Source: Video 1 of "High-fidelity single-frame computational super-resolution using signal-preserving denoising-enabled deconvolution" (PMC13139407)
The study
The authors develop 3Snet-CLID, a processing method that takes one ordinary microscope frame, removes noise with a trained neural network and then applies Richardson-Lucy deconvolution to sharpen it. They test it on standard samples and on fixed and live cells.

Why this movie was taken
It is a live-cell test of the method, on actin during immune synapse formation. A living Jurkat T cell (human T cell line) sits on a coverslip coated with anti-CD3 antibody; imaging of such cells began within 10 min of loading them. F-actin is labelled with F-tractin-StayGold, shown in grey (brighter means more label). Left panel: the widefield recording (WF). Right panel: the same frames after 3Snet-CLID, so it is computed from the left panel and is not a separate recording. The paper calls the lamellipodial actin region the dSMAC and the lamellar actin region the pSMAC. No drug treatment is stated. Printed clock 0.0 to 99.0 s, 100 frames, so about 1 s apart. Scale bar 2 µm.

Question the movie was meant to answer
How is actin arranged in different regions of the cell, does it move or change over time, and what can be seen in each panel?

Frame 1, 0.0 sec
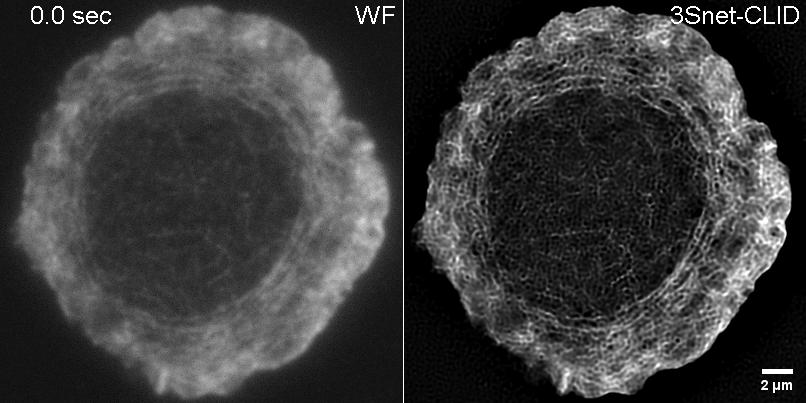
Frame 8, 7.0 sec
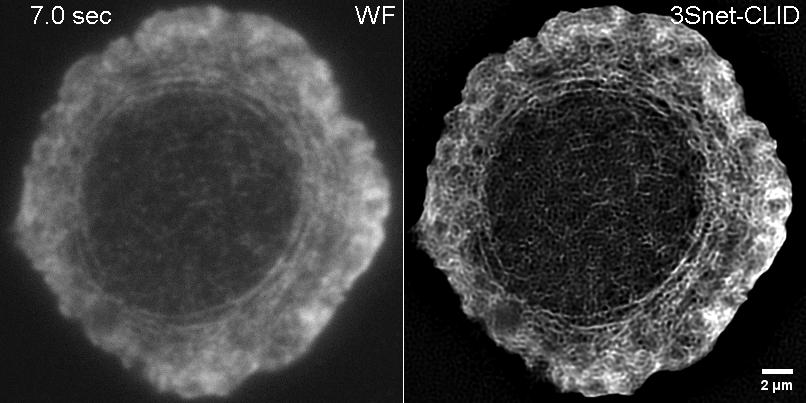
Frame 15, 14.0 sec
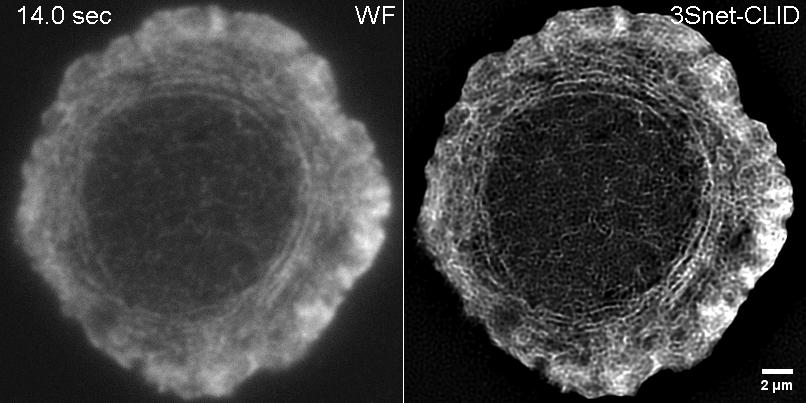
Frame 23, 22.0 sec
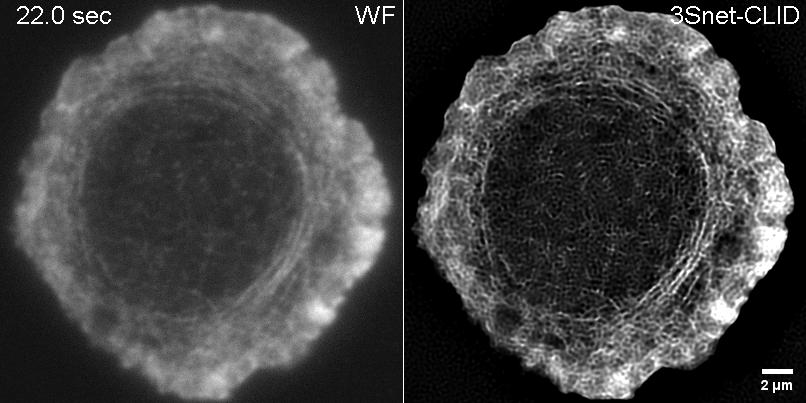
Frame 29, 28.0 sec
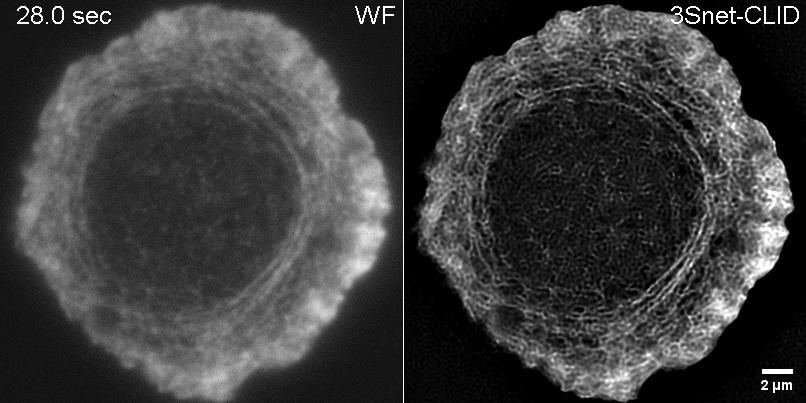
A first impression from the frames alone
A round, sharply bounded F-actin hole stays put through most of the movie. Seen in frames: a round dark spot of about 1-1.5 µm, often outlined by a thin rim after processing and also dark in widefield, stays almost in place from the first seconds until at least the mid-70s and probably to about 87 s. It is rounder and steadier than the irregular gaps on the fast flank. Arcs on this side move at about 13 nm/s, so advection would carry a passive hole roughly 1 µm over this time. Inference: an object or membrane feature may exclude actin, such as a vesicle, an invagination, a non-adherent pocket or a coating defect. The actin must flow around it or turn over there.

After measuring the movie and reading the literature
Dim actin patch stays put while actin flows through
In the one spreading T cell where this could be tested, a single round dim patch about 2 µm wide stayed in place for 99 s while actin texture kept sliding inward across it at the neighbouring speed, so it is a thinned or lifted spot, or possibly a shadow in the optics, and not an obstacle that actin flows around.

The outer actin ring of this T cell slides steadily inward. On its slow, lower-left side sits a round dim patch. The first reader noticed that it stays put and inferred that something excludes actin, so that actin must flow around it or turn over there.

What decides the cause cannot be tested here: there is no depth series, contact image, membrane marker or blank camera frame, and there is one patch in one cell.

The patch itself is real. It is in the raw widefield panel, so processing did not create it, and it lasts to the final frame. It is about 2 µm across, larger than described, with a soft rim, and about 65% as bright as its surroundings. None of 34 matched places in the ring is as dark. Its centre moves 0.09 µm inward in 99 s.

The striking part is the flow. Faint moving texture inside the patch travels inward at about 32-38 nm/s, above time-shifted controls and close to the neighbouring ring. Replacing the inside by structureless light abolishes that signal, so an empty hole would have been recognised. Passive carriage would have moved the patch over 3 µm. The vectors do not part around it. A detour is not supported; something fixed is. Direction within shorter parts of the movie is too noisy to read.

What fixes it? Either the actin sheet is thinner or out of focus there, or something shades the image. One constant mask removes the patch visually throughout, as dust would, and the cell does not drift, so position cannot separate the two. A shadow, however, dims texture and haze alike; synthetic shadows at 17 sites left their ratio nearly unchanged. In the patch that ratio is lower than at all 34 control sites, and its fall from surroundings to centre is matched by 1 of 34. The effect is weaker in the first half, where 2 of 34 match, and a larger window did not show it. I favour a thinned or lifted patch (48%), then dust (22%), then an organelle (21%).

A smaller fixed dark spot on the fast flank also has flow through it. Movie 2 could not test the point.

The source paper does not discuss the patch; it is faint and unmarked in Fig. 4a. NK-cell work already reports that uneven membrane topography makes areas look actin-depleted. This is a modest example of that kind.

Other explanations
1. Fixed optical shadow (dust), about 22%. For: pixel-fixed; dividing by one constant 36% disc mask nearly removes it in all 8 time blocks shown; 2 µm is about 30 camera pixels, a plausible dust size (inference); ratio cv is ordinary; flow is unaltered. Against: relative texture is too low (0 of 34 sites as low) and synthetic dust does not lower it; fitted shape and depth vary, though flowing texture also causes that. The cell does not move, so position cannot separate pixel-fixed from cell-fixed.
2. Static organelle or vacuole displacing label while actin slides under or over it, about 21%. For: round, about 2 µm, low in-focus texture. Against: no marker; no consistent rim in widefield; an organelle in flow would be expected to be carried or jiggle (inference).
3. Actin-free hole with flow diverted around it (first reader's inference), about 4%. Against: through-flow with positive and negative controls.
4. Transient gap or chance persistence, about 5%. Against: 0 of 34 sites as dark; gaps should travel with flow.
5. 3Snet-CLID artefact: excluded as the cause, since the patch is in the raw panel; fine texture inside it in the processed panel is not trusted.

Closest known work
Nearest: PMC5835143 (opened, passages). Live NK synapses: uneven membrane topography gives artefactual F-actin-depleted areas (IRM), and true clearances up to 3 µm² open and close quickly. Same: dim actin areas of this size, and topography as cause. Different: NK cells, no retrograde flow there. What is left as new: one fixed patch in a T-cell ring, with flow measured across it.
PMC3172191 (opened, passages): NK clearances mostly 250-749 nm, few to none above 750 nm; smaller and granule-related.
PMC4448150 (opened, passages): broad central actin depletion at the CTL synapse; different place and scale.
PMC6898998 (opened, passages): Jurkat actin architecture and flow; passages found discuss foci, not dim patches.
PMC13371924 (opened, word search for hole/void/devoid found nothing).
PMC4550233 (abstract only): shadowing in TIRF illumination by cellular structures.
Search was limited to titles and abstracts, so absence in print is not shown.

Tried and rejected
A first blob tracker locked onto the dark exterior; only its local weighted centroid is used. Early disc fits hit parameter bounds and are not relied on; one of six later fits also hit a bound. Control sites at 25-151 degrees in a check fell at the cSMAC border because the mask was unfilled, and were replaced. In a check a larger window put relative texture at the 11th percentile, i.e. not unusual; the smaller window excludes the rim but the result depends on window size. The radial fall of relative texture first lacked a null; a check supplies it, and 1 of 34 sites matches, so that argument alone is weaker than first stated. Flow in the middle and last thirds gave large tangential values at low correlation, so time-resolved direction is unreliable. A check gave no output and was rerun.

